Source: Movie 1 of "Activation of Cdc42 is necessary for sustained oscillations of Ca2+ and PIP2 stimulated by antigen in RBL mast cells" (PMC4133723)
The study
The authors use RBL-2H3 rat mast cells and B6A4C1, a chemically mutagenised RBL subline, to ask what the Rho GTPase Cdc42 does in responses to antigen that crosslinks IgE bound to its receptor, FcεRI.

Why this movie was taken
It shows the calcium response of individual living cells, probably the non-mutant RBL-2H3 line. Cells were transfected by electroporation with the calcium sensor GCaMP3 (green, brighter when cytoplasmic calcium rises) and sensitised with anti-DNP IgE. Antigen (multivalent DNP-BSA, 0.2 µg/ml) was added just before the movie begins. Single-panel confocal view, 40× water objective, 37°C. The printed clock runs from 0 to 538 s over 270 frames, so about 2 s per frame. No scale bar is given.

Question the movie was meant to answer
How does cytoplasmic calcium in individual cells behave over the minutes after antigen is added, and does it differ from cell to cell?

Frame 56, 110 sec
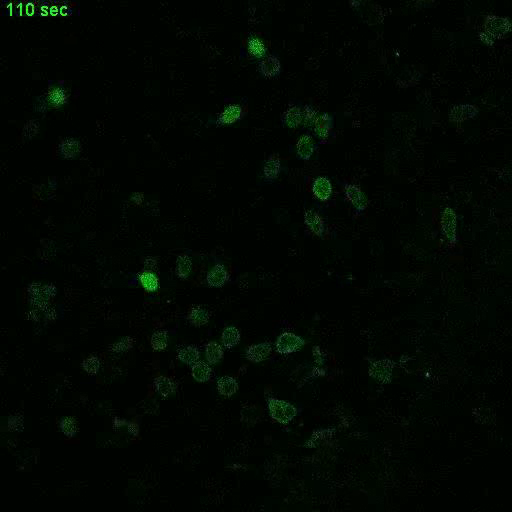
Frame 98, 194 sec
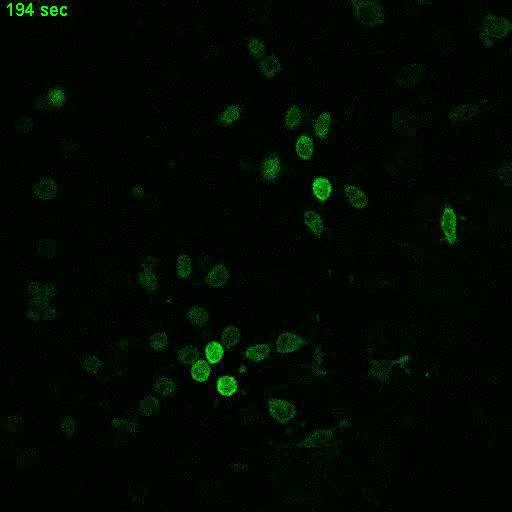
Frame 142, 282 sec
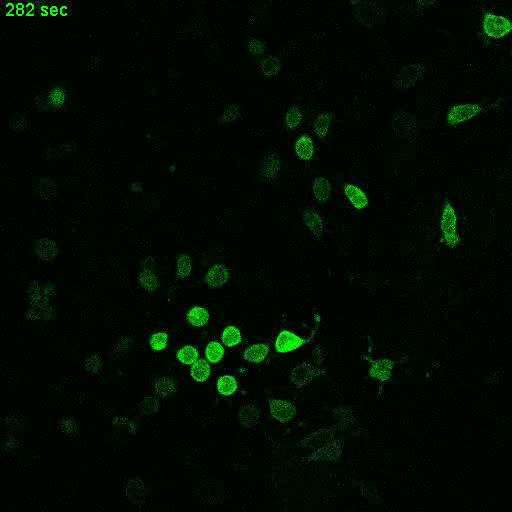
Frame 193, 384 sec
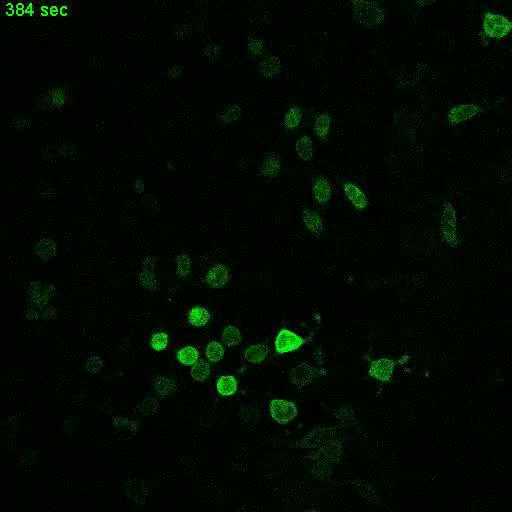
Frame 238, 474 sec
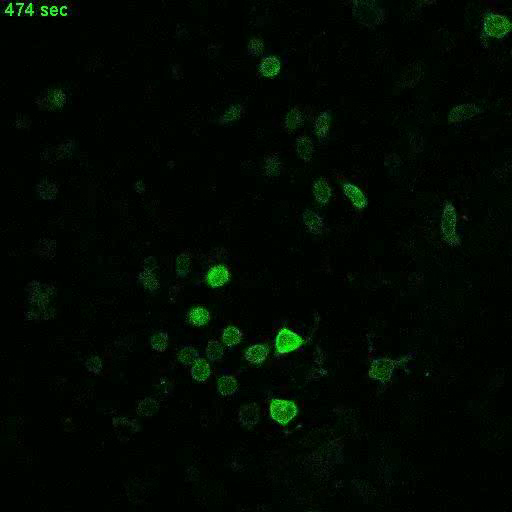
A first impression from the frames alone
The process and its tip can be bright while the cell body is near rest. Seen: the tip is clear in frames 100, 116, 123 and 139 while the body is dim. Both are bright in frames 131, 142 and 147. In frame 108 the body is very bright but the tip is not prominent. The process becomes hard to see later, although the body stays high. Inference: the tip may be a partly independent calcium compartment, with local IP3 release or entry and a high surface-to-volume ratio, and could sometimes precede the body. Alternatively it moves through the focal plane, or belongs to another low-sensor cell. Body-off/tip-on together with body-on/tip-off argues against simple diffusion from the body.

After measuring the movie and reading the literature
Mast cell arms can fire calcium alone
After an allergic trigger, calcium signals in the thin arms of a few mast cells sometimes flash while the cell body stays quiet, and in the best-seen cell such flashes fade at the neck or run into the body, although most body flashes are not led by the arm.

What cannot be tested comes first: there is no volume marker, z-stack or inhibitor, so 'calcium' and its source are inferences.

The teardrop cell carries a thin process with a swollen tip. The first reader saw the tip bright while the body was dim, and the pixels confirm it. In single 2 s frames the tip rises to 83 (frame 100), 94 (116) and up to 111 (122-124), 19-28 standard deviations above its early level, while the body stays within about two. The reverse also occurs: at frames 105-108 the body is about fourfold up and the tip flat.

A kymograph links them (8). At frame 123 F/F0 falls from 4.8 at the tip to 2.5 at the shaft base and 1.1 in the body. The frame 105-108 body spike spreads into the shaft, well above glare at equal distance (34), and fades before the tip. At frame 131 tip and apex are bright while the far side of the body is nearly at rest; one frame later the whole body is on. The tip does not move, tip onsets miss codec refresh frames, and no other cell body co-varies, although one satellite spot off the shaft does (6, 8).

Counting narrows the claim. Process-confined signals with a resting body occur as 8 events in 4 of 6 process-bearing cells measured. Four are strong, in two cells (teardrop, stellate); the lower cell has one weak event and the Movie 2 left cell three single-frame ones, which I first missed (18, 35, 39). But over 44 body onsets in four Movie 1 cells the process was first in 9, simultaneous in 8, later in 18 and silent in 9 (35). Processes are therefore not usual triggers here. In Movie 2 the first response lit the process one frame early in 2 of 2 cells, one event each (9, 11).

The best reading is a semi-independent compartment in the teardrop process, with signals that can fade at the neck either way; for the other cells only timing is shown. Release, entry, surface-to-volume ratio and active spread are untested. Focus movement or another cell's process remain possible at about one in ten each.

The source paper's seven figures and supplement show no process-versus-body comparison (15, 16, 17, 24, 28, 36, 37, 40); its rule of counting half-maximal peaks would probably miss these events (33). The nearest paper opened, PMC7253181, describes brief local puffs beside global signals, not in mast cells in the passages read (38). From memory, unopened, the same laboratory reported in 2009 that waves start at RBL protrusion tips. What may remain new is the repeated confined firing and the two-way fading, the latter in one cell.

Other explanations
1. Process moving through focus, about 0.08. For: no volume marker; late tip falls below baseline; Movie 2 flashes last one frame. Against: 4-8-fold one-frame jumps at fixed centroid, shaft rising with tip, adjacent structure steady (29 at f100 against 28-33), different times in different cells.
2. Process of another poorly expressing cell, about 0.1. For: satellite spot co-fires. Against: body spikes spread into its base beyond scatter; f131 enters the body there; no other cell body co-varies with the tip.
3. Diffusion from the body as sole cause: rejected for the teardrop (tip on with body at rest; tip off with body near maximum). It may explain many of the 18 body-first onsets in all 4 Movie 1 cells.
4. Codec or display artefact, <0.02 for the teardrop; higher for weak single-frame events. Lower cell f136 is a refresh frame and is not counted as confined.
5. One shared signal read faster in a small volume: could explain short process leads, not confined events.

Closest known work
Nearest OPENED paper: PMC7253181 (eLife 2020, passages read): local IP3-evoked Ca2+ puffs of tens to hundreds of ms within a few micrometres coexist with cell-wide signals. Same: local and global calcium in one non-neuronal cell. Differs: no mast cells, antigen or processes in those passages; here the confined events last 2-8 s and fill a process. PMC4133723, opened: same movies, whole-cell oscillations only.
Nearest overall, from memory, NOT opened: Cohen et al. 2009 (J Immunol, same laboratory; not returned by; a guessed id was not in the open collection, 29). As recalled, antigen Ca2+ waves in RBL cells start mostly at protrusion tips, with local puffs under a micropipette. This is a lead; it would make process-first starts already known.
Left as possibly new: repeated confined events under soluble antigen with fading at the neck, and a body spike fading before the tip. PMC6284150 (astrocyte model) was seen as an abstract only. Ten searches returned no mast cell report of this.

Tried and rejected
Processes as general initiators: rejected by count (first in 9, same in 8, last in 18, silent in 9 of 44 body onsets). Codec refresh as cause of tip events, focus drift, body glare, another cell body: tested and disfavoured (6, 8, 34). Late tip silence as evidence: not used. Teardrop f137-140: not clean, body z 3-5. Teardrop f176: tip fires while body is high, so not 'body at rest'. Movie 2 right cell process onsets f69, 140, 203: no visible flash (39), discarded.

